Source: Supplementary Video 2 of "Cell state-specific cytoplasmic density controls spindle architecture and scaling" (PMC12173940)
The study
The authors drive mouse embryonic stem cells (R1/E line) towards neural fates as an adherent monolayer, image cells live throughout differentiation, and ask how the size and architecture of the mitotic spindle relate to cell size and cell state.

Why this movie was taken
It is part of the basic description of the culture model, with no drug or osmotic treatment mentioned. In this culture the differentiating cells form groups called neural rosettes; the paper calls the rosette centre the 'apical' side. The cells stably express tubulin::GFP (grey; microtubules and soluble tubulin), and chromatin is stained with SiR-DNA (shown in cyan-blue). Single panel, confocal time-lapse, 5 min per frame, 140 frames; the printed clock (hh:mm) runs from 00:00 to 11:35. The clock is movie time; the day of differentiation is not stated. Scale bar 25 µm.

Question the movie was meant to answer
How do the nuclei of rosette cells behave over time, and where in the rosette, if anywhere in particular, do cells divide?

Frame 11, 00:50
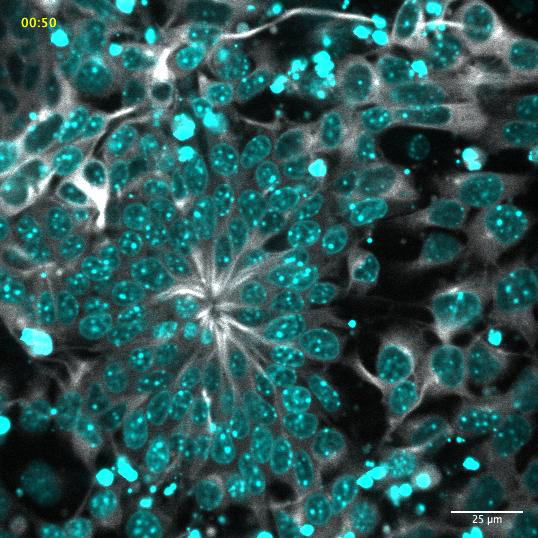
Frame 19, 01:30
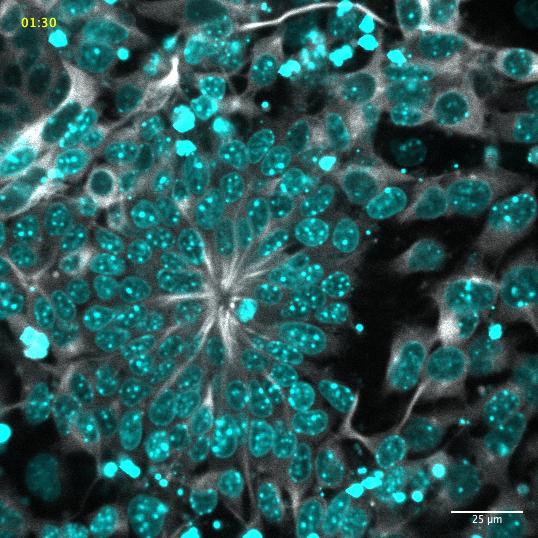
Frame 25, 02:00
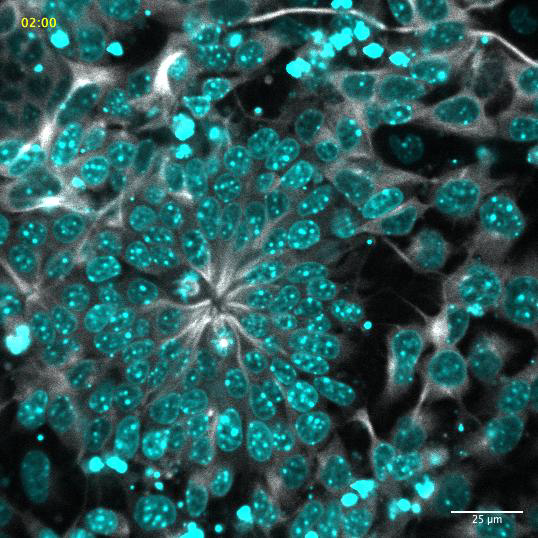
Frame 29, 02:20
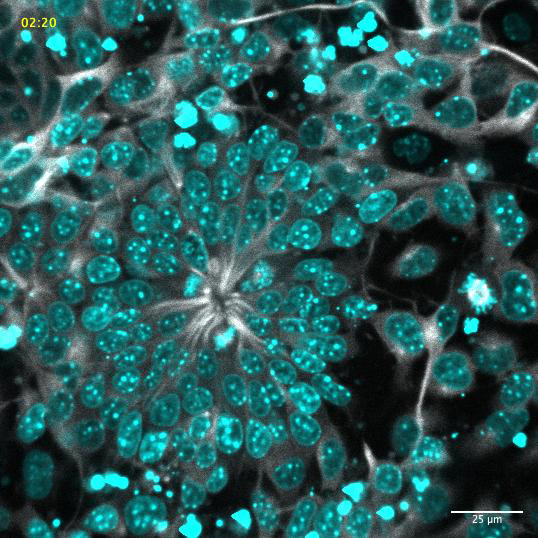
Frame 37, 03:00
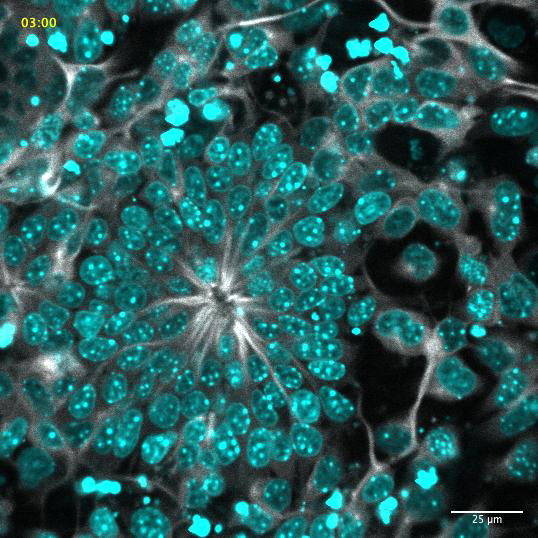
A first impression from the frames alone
Rosette cells part their chromosomes over a shorter distance than spread cells in the same field. Rosette sister sets measured at or soon after anaphase are about 6-9 µm apart (00:35, 00:40, 02:30, 02:35-02:40, 05:15, 06:05, 07:00). Cells outside give about 12-16 µm (02:35, 03:25, 05:20, 05:55, 06:20, 07:15, 09:25, 10:35). The two ranges do not overlap. Known: spindle length and anaphase elongation scale with cell size up to a limit. Inference: the narrow apical space, a smaller cell volume or a different cell state may limit elongation in the rosette. This bears on the study's main theme with both cell types under identical imaging. Caveats: 5 min sampling catches different anaphase moments, and tilt shortens projected distances.

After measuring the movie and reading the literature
Rosette cells separate chromosomes less than spread neighbours
In one movie of a mouse stem-cell neural rosette, the seven measurable divisions at the crowded centre showed chromosome sets at most about 10 µm apart, while nine divisions of larger spread cells around it showed about 12-16 µm; the cause was not tested.

Limits first. The test that would settle the cause, 3D separation against cell volume at matched anaphase times, cannot be run on this movie. The evidence is one rosette in one field, and only 7 of at least 13 rosette divisions lay flat enough to measure.

A neural rosette is a ring of slender progenitors whose tips meet at one point. Cells divide beside that point, wedged among neighbours; larger, spread cells divide around the ring. The first reader saw that rosette sister chromosome sets part less. In the cells counted this holds: 7 of 7 rosette divisions stayed below 10 µm (mean 8.7) and 9 of 9 outside divisions were above 11 µm (mean 13.8). Rosette sisters came closer again in the next frame in 6 of 6 pairs; outside sisters were farther apart in 7 of 7, three by under 0.5 µm.

Several measurements weaken this. One dark outside cell read 10.3 and 11.1 µm in earlier frames, with a barely visible second set. Across threshold settings the groups come within 0.7 µm. Sister sets are unequal in area in 5 of 7 rosette pairs against 2 of 9 outside, a sign of more tilt. Frames are 5 min apart, so a short rosette peak could be missed. Against tilt as the whole story, a thin-section simulation shows hardly any shortening, and rosette plates look no thicker than outside ones; but the movie's z settings are not given and two rosette pairs are borderline.

Why the difference? By eye, rosette mitotic cells are about 9.5-12 µm wide and outside cells 14-18 µm, so separation is roughly 0.8 of width in both. Ordinary size scaling is the simplest reading (about 60%), but it is inferred: widths and distances come from the same division in only 2 of 7 rosette and 5 of 9 outside cases. Crowding, cell state and size go together here.

The source paper reports metaphase scaling with cell volume in this system and uses this movie for nuclear migration and apical division. I found no anaphase comparison in the text searches, the three figures opened or the supplements searched. The nearest paper opened shows that crowded apical radial glia are smaller and more error-prone in mitosis than free ones. Zebrafish anaphase scales with cell length; worm chromosome segregation largely does not. What is left as new is the size of the difference in this culture. Video 1 could not repeat it.

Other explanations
1. Mechanical limit from crowded neighbours beyond size: about 20% as the main cause. For: re-approach in 6 of 6 rosette pairs. Against: separation-to-width is about equal. Not tested.
2. Tilt, projection or missed peaks in time: about 15% as the main cause. Against: in a simulated 1.5-3 µm optical section a true 12-15 µm never reads below 10 when both sets are visible, but this assumes flat discs and a thin section, and Video 2's z settings are not stated. In a projection, 14 reading as 9 µm needs about 50° tilt, and plates about 5 µm thick or more; rosette sets are 2.5-4.6 µm thick, outside 2.8-5.0. Two rosette pairs (f9, f85) have a set at 4.6 µm, so they are not cleanly excluded. For: unequal sets in 5 of 7 rosette pairs. Timing is weakened but not rejected: a peak shorter than 5 min could be missed.
3. Cell state alone: about 5%. The paper's state effect on metaphase spindle length at equal volume is about 1 µm, small beside a 5 µm gap. The identity of the outside cells is unknown.
4. Scale, drift or repeated frames: rejected (both groups share the field).

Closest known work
Nearest: PMC13482099 (opened in passages): crowded mouse apical radial glia have smaller mitotic volume than free cells in 2D, with more lagging chromosomes. Same: crowded apical neural progenitors against free cells. Differs: the passages read give no sister-set distance.
PMC12173940 (source, opened): metaphase spindle scales with cell volume in this system; no anaphase, no rosette against spread cells.
PMC11821524 (opened in passages): zebrafish cleavage, the position of nuclear reformation scales with cell length through anaphase B velocity. Same principle, much larger cells.
PMC13448692 (opened in passages): C. elegans spindle length scales with size but segregation dynamics are largely invariant. Partial counter-example.
Not opened, search results only: PMC8774166, PMC7063569.
Left as new: only the size of the difference in sister separation between rosette and spread cells within one field of this culture.

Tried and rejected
Nine segmentation settings: the gap stays but narrows to 10.7 against 11.4 µm at the extremes. Tilt simulation and set thickness: tilt is unlikely to explain the whole gap, not excluded for every pair. First against later frames as a timing check: does not remove the gap, but a short peak could be missed. Search for outer-rosette anaphases: a prometaphase cell at f70, about 35 µm out, most likely moves to the apex by f72; a division near f109-114 could not be paired and was left out. Not run: automated cell outlines, 3D volumes, a statistical test of separation per cell width. Video 1 as a repeat: no chromatin channel.

